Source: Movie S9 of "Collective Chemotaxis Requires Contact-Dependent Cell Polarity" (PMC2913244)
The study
The authors use Xenopus cephalic neural crest cells, which begin migrating as a cohesive group, to study how groups of cells move directionally. Explants are dissected from embryos, cultured on fibronectin and filmed by time-lapse microscopy.

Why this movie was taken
It tests the role of N-cadherin, a cell-cell adhesion molecule expressed by these cells. Two panels are side by side and labelled: control cells (left) and cells injected with an antisense morpholino against N-cadherin (right, "N-Cadherin MO"). Green fluorescence outlines the cells; it is probably membrane-GFP, used elsewhere in the study, but the caption does not name it. The caption mentions no added chemoattractant. Control images were taken once per minute and morpholino images every 2 min; the control side is played twice as fast so that the speeds match. Many frames in the file are repeats. No clock or scale bar is visible, and total duration and scale are not given.

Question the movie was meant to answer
How do cell shape, protrusions, movement and the relations between neighbouring cells compare in the two panels over time?

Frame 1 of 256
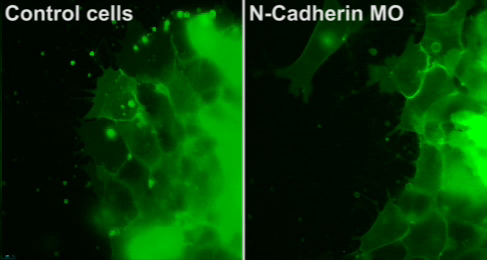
Cephalic neural crest cells are leaving an explant as a sheet, crawling onto fibronectin, which they normally grip through integrins. In other work on these cells, contact between neighbours inhibits protrusion at the junction: N-cadherin engagement is linked to low Rac1 activity there, leaving Rac-driven actin assembly to push lamellipodia out at the free edge. The morpholino lowers N-cadherin by blocking its production, so the movie can test whether neighbours still restrain one another's protrusions and stay together as a group.

At the start, both groups have spread cells at the margin and a thick, bright mass behind, probably piled-up cells. Control edge cells share thin, continuous borders, and the outermost ones send short lamellae and fine spikes into the cell-free space. Morphant cells also still touch, so N-cadherin depletion has not abolished contact; other adhesion molecules may contribute, or knockdown may be incomplete. One morphant edge cell extends a broad, ragged lamella outward, while its rear meets neighbours along a strongly labelled curved border, which could be apposed, folded or overlapping membranes. Another elongated morphant cell lies apart from the main margin, with a ruffled end. A single frame cannot show whether it detached, or whether any cell is crawling over its neighbour.

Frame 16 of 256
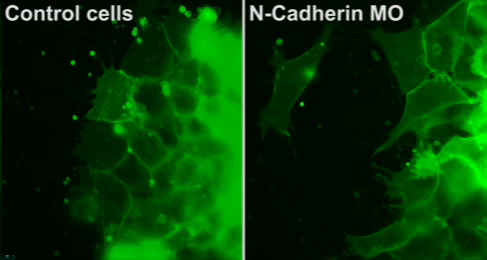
The morphant cells are remodelling their contacts much faster than the controls, as if weakened junctions no longer hold neighbours in place. The ragged edge cell spreads into a broad, smoother-edged sheet, and its strongly labelled curved border thins and straightens, which favours folded or closely apposed membrane over stable overlap. Behind it, a gap opens between cells and then narrows to a slit with small finger-like bridges, so contacts still re-form. The next cell draws out into a tapered outward process as space opens beside it. By the end, a ruffled, spiky protrusion has appeared from the bright mass among other cells; it probably reflects Rac-driven actin assembly where contact would normally suppress it, though overlap cannot be confirmed. The isolated cell moves further into view, reshaping its leading end.

Control cells keep largely the same neighbours, continuous borders and short outward spikes, with little net advance, consistent with stable adhesion.

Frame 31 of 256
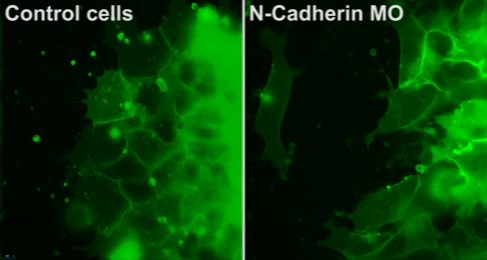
The morphant cells push protrusions over as well as toward their neighbours, as expected if N-cadherin no longer fully shuts down protrusion at contacts. Midway, a bright, splayed protrusion bursts across the rear border of the broad edge cell and lies over part of it, then withdraws, leaving a clean border. The spiky protrusion seen earlier at the bright mass gives way to broad, ragged lamellae that spread among the cells behind the edge. Rac-driven actin assembly probably powers both.

Contacts and polarity also turn over quickly. The slit with finger-like bridges closes into a continuous border, so morphant cells can still make junctions. The broad edge cell loses much of its outward lamella, while the tapered cell below it retracts its process, then rebuilds a wider, spiky front. Two cells lower down extend outward, with a gap opening and partly closing between them. The isolated cell realigns and shifts further from the group.

Control cells keep their neighbours and borders with little advance. Their spikes face mainly outward, but the spiky edge cell also spreads a small ruffled lamella from its rear corner onto a neighbour, so even normal contacts do not stop every protrusion.

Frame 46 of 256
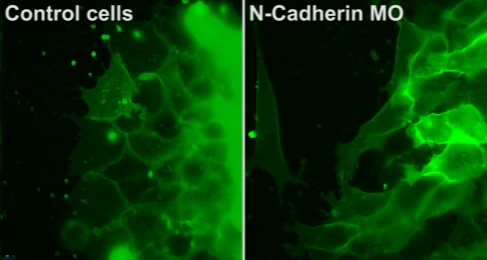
The morphant cells now give the clearest sign so far that contact no longer stops protrusion. A neighbour's ruffled lamella appears at the rear of the tapered edge cell and then lies as a brighter band across it, best explained by two membranes overlapping. The band later shrinks into a bright knot at their junction.

The edge cell meanwhile builds a broad, spade-shaped lamella, probably Rac-driven, and stretches outward while its rear stays attached. A fan of lamella, apparently its own, then reaches the lower cells and appears to meet them, enclosing a gap. The gap is only partly empty, because a faint, flat cell reaches into it from behind. Behind the edge, the ragged bright lamellae resolve into two cells, one compact and one with a jagged protrusion. The lower edge cells advance outward, and the isolated cell polarises into a thin tail and a broad, spiky end.

Control cells keep their neighbours with little advance. One edge cell becomes more angular, and the ruffle at its rear contact shrinks from a lamella to a lobed, curled remnant on the neighbour. That protrusion began despite the contact but did not keep extending, so inhibition there is probably strong but not absolute.

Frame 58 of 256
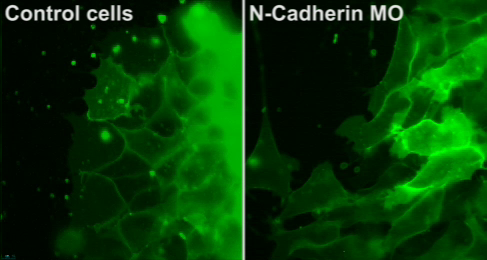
The morphant cells make contacts that do not last, while protrusions keep growing among neighbours. The outward edge cell draws its front back from the lower cells to a narrow, blunt end. A ragged process under its flank, either its own remnant or a neighbour's, still bridges to them by forked tips and thin strands, then lets go. The enclosed gap opens to free space, with a faint, flat cell spread inside it. The edge cell then builds a new rounded lamella facing outward. Withdrawal after contact therefore does occur, through weak adhesion failing under tension or delayed contact inhibition.

Behind it, the two bright cells spread broad, jagged lamellae side by side, and the upper one briefly sends a spike toward its neighbour. Both then become more compact, keeping ragged fronts. Another bright lamella spreads across cells above, probably overlapping them. Such repeated protrusion fits poorly restrained Rac activity. A lower edge cell moves outward as the isolated cell broadens toward it, and they appear to meet, so separated cells can re-encounter the group.

Control cells largely keep their neighbours and borders; the spiky edge cell rounds somewhat and its rear ruffle shrinks, consistent with inhibition at contacts.

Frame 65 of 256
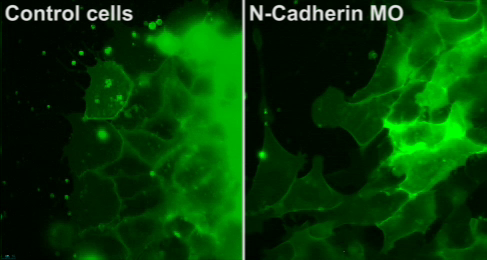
The morphant cells probably overlap more now, as would happen if N-cadherin-poor contacts fail to stop protrusion. Where the two bright cells meet, a broad, intense band forms and then breaks into patches as both margins remodel, which fits stacked lamellae better than a single thin junction, although folded membrane could add to it. The bright cell above pushes a jagged lamella down across a dimmer neighbour, then shortens and rounds its tip, leaving thin strands that are probably retraction fibres. Protrusions therefore can still withdraw, but only after extending well into neighbouring territory.

The outward edge cell swells its front into a rounded lamella while keeping a continuous border at its rear, and a small gap beside its upper neighbour opens into free space. The formerly isolated cell stays joined to the lower edge cell along part of their border, despite a gap opening above, so its re-encounter has produced at least a short-lived contact.

Control neighbours stay together; the spiky edge cell smooths against them and keeps spikes on its free side.

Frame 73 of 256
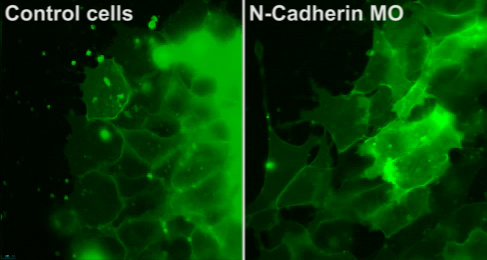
The morphant cells keep remaking their contacts, so N-cadherin-poor junctions can form but seem unable to set lasting boundaries. The intense band between the two bright cells resolves into a thin border with a small gap, suggesting that the overlap or folding was transient. The upper cell then spreads a ragged lamella forward, and a new bright patch appears where the two fronts meet, probably renewed overlap. Jagged protrusions also appear at their rear, so protrusion is not confined to the side facing free space.

The outward edge cell's rounded lamella splits into pointed lobes and then shrinks to thin processes, while a gap opens along its upper border. Below it, the lower edge cells extend toward it, narrowing the free space. The formerly isolated cell now shares a longer, continuous border with its neighbour, so its contact has strengthened rather than failed.

Control cells retain their neighbours and borders, with little advance.

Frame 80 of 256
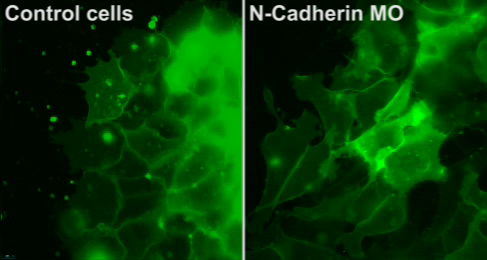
The morphant cells are shifting protrusion and contact together, with overlap building and collapsing within this short interval. Where the two bright cells meet, intense patches form again and then resolve into a thin, sinuous border with a bright knot and a small hole. This fits temporary lamella stacking, or folded membrane, at an adhesion that cannot fix the boundary. The lower bright cell's jagged rear smooths as space opens behind it. The bright cell above loses its ragged front and narrows to a spindle, so protrusion can still collapse near neighbours, perhaps through residual inhibition or tension.

The outward edge cell rebuilds a rounded lobe, probably Rac-driven, that becomes a broader, angular front. Its flank meets the lower edge group, largely closing the gaps between them. The formerly isolated cell pulls in its long, thin tail while its shared border straightens and persists, so it is losing its old rear as it settles against its neighbour.

Control neighbours keep their borders, while edge cells extend spikes and a small lamella into free space. The flat edge cell beside the spiky one begins to bulge, its rear outline becoming rounder.

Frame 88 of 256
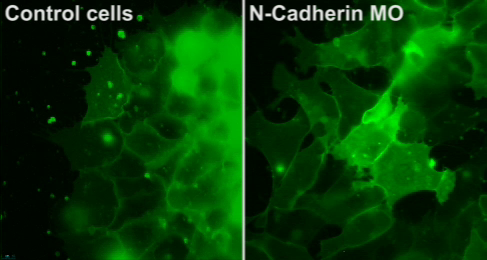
The morphant cells lose one long contact while resolving another, as expected if N-cadherin-poor junctions form readily but yield under traction. Behind the outward edge cell, the thin border with the cells above opens first as a small hole and then as a wide cell-free space with smooth, concave rims, which suggests the cells are pulling apart under tension. Meanwhile the intense patches between the two bright cells disperse, leaving a short, thin border, so that overlap or folding was again temporary. The lower bright cell then pushes a ragged lobe from its rear and jagged fingers toward the edge group, so its protrusions remain poorly polarised.

The spindle-shaped cell keeps a rounded, bright-rimmed tip against the upper bright cell, while its thin rear still reaches the thick mass. The formerly isolated cell loses its thin process and keeps part of its shared border, although a gap appears at one end.

Control cells keep their neighbours; the spiky edge cell becomes more pointed on its free side. Its flat neighbour at the edge draws in its free margin and rounds up into a dome, probably to prepare for division, and small spaces open between the two near the free edge.

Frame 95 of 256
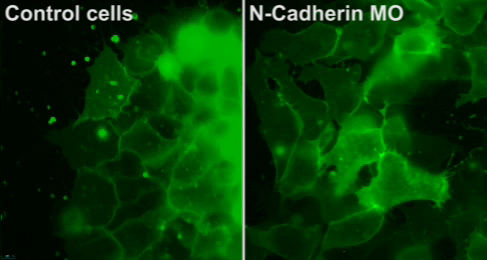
The morphant cells swap contacts wholesale over this interval, breaking some under apparent tension while making others. The spindle-shaped cell pulls its tip off the upper bright cell, first narrowing to a short tongue and then to a thin point that meets a fine border ahead of it. Delayed contact inhibition or rear contraction could drive this withdrawal. Between the two bright cells, the straight border thickens into an intense curve, probably overlap or folded membrane, then reduces to a bright knot beside a newly opened hole. The lower bright cell extends a rear lobe, then shortens it, leaving thin strands that are probably retraction fibres.

The edge cells meanwhile spread into the free notch between them, leaving only a small hole. A cell with a ruffled margin spreads into the wide gap behind them and reduces it to a slit, although another gap beside it stays open. Behind the bright cells, cell-free space widens, so the group is loosening.

Control cells mostly retain their neighbours. The edge cell that rounded up is now a compact dome, still attached along its rear, with a small gap toward the spiky edge cell at the free margin; the spiky cell's own rear border becomes jagged without separating.

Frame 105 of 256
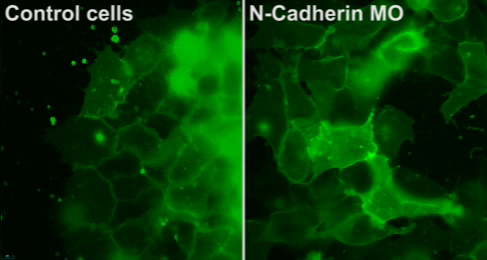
The morphant cells send protrusion into neighbours while pulling against their remaining junctions, so contact neither halts the lamella nor holds the group together. The upper bright cell withdraws the lobe beside its sister and pushes a ragged lamella toward the edge group. It meets a rounded edge cell, and bright patches then build where they adjoin, probably from membrane overlap driven by persistent Rac activity.

Its border with the lower bright cell shrinks to a bright knot beside a growing gap. That lower cell thins from a broad triangle to a narrow neck with a drawn-out rear, as expected if it is stretched between this junction and a trailing attachment. The spindle-shaped cell's tip withdraws and rounds, widening the free space. Two cells bordering that space spread into it, the farther one with a tapered lobe, so some protrusion still favours open substrate.

Control neighbours keep their borders. The domed edge cell stays round with a smooth outline, as a cell in mitosis would, and remains attached while the spiky cell beside it closes most of the gap between them. A bright patch forms where they meet, from folded membrane or a short lamella.

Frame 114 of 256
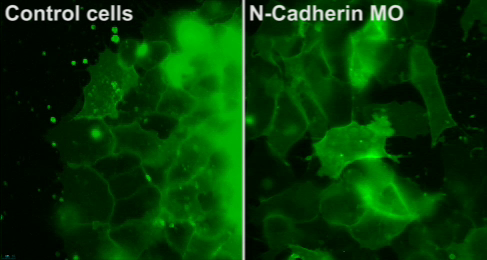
The upper bright morphant cell reverses its polarity, giving up its front against the edge group and building a new one over another neighbour. Its ragged lamella withdraws from the rounded edge cell, leaving thin processes that are probably retraction fibres; delayed contact inhibition or failing adhesion could explain this. At its opposite end a ruffled lobe forms beside an intense patch at the junction with the lower bright cell. That patch thins to a curved border, while a jagged lamella spreads across the dimmer neighbour, probably as Rac-driven overlap that contact has not stopped.

The lower bright cell shortens its drawn-out rear somewhat and blurs out of the focal plane, so it is probably thickening as it contracts. The spindle-shaped cell's tip turns blunt and bright, with a fine strand linking it to the upper bright cell. The dimmer cell spreads across free space and appears to meet the elongated cell beyond, which narrows.

In the control, the rounded edge cell elongates and then pinches into two lobes with a bright band between them, so it is dividing; the signal there fits membrane gathered at the cleavage furrow. The sheet holds together around it, with only a small gap beside the new daughters, while the spiky cell pushes a bright lamella into the contact. Other control cells retain most neighbours and borders, with little advance.

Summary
Neural crest cells crawl on fibronectin using actin-driven protrusions. In other work, N-cadherin contacts lower Rac1 activity locally, and blocking N-cadherin raises Rac1 at the contact and lets explants invade each other (PMC3877381). Frames 1 to 114 hold 61 control and 31 morphant pictures, so with the stated intervals both panels cover about 60 min, roughly half a minute per frame. Frames 115 to 256 replay most of the same sequence in slow motion.

Control cells behaved as a cohesive sheet. Their front advanced about half a cell width in the hour, and most kept their neighbours and continuous borders, with spikes mainly on free edges. One edge cell rounded up from about frame 80 and cleaved in two by 112 to 114, about 17 min later, without the sheet coming apart.

Morphant cells started in contact but advanced and rearranged far more. Cells covered about half of their view at frame 1 and 85% by frame 88, against 62% to 69% in the control. By 24 to 46 they pushed ragged lamellae over neighbours. From 58 to 80, bright bands between cells formed and dispersed, while a separated cell joined the group. By 88, a wide gap had opened behind the edge. By 114, the thick mass had largely spread, free space lay among the cells, and a bright cell had reversed its polarity. Contacts therefore still formed, but were probably too weak, or signalled too poorly, to hold boundaries and restrain protrusion.

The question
The movie answers partly: clearly for behaviour, less so for mechanism. Control cells are mostly polygonal and stably bordered, with outward protrusions and slow collective advance (frames 1, 46, 73, 88, 114). They are not perfectly inhibited: one cell spread a ruffle onto a neighbour (16 to 46) and pushed a bright lamella against the dividing cell (105 to 114). Morphant cells become elongated or jagged, exchange neighbours, open and close gaps, and protrude in several directions, including toward other cells. Over matched 2 min steps the cell pattern correlates at about 0.92 in the control and 0.70 in the morphant; after 40 min the control still correlates at about 0.7, but the morphant hardly at all. Apparent overlap is strongest at 24, 39, 65 and 114, but folded or thick membrane could look similar. A companion movie supports real overlap: with an N-cadherin blocking antibody, the overlap between two explants grows from 22% to 47% of their combined area, against 6% to 10% in controls. Morphant protrusions sometimes withdraw, so contact inhibition looks weakened or delayed rather than absent. Rac1 and junction forces are not shown, there is only one explant per condition, and the stage of spreading may differ between the two.

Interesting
1. The separated morphant cell met the group around frames 54 to 58, and its shared border lengthened by 73. Residual N-cadherin or another cadherin may support adhesion; cadherin-11 is also present in these cells (PMC3877381). I am fairly sure of the contact, unsure of the cause. Staining junctions and depleting a second cadherin would test it, with morpholino-resistant N-cadherin as a rescue control.

2. Gaps between morphant cells have smooth, concave rims (frame 88), and strands link separating cells. Traction may exceed junction strength. In colliding crest cells, however, N-cadherin normally removes matrix adhesions near the contact, and the resulting tension drives separation; the morpholino leaves more of those adhesions in place (PMC5988567). Matrix grip kept under contacts could thus explain both overlap and late separation. Confidence is moderate, since retreating lamellae could leave similar shapes. Traction-force imaging and laser cutting of junctions would distinguish these.

3. The brightest morphant cells show the most obvious overlap, then withdraw or reverse (65, 105, 114). They might carry more morpholino, or simply be easier to see, since faint, flat cells also lie in some gaps (43 to 61). Confidence is low for dose, moderate for delayed contact inhibition. Mosaic explants with a morpholino tracer, separately coloured membranes, confocal sections and a Rac1 biosensor would test both.

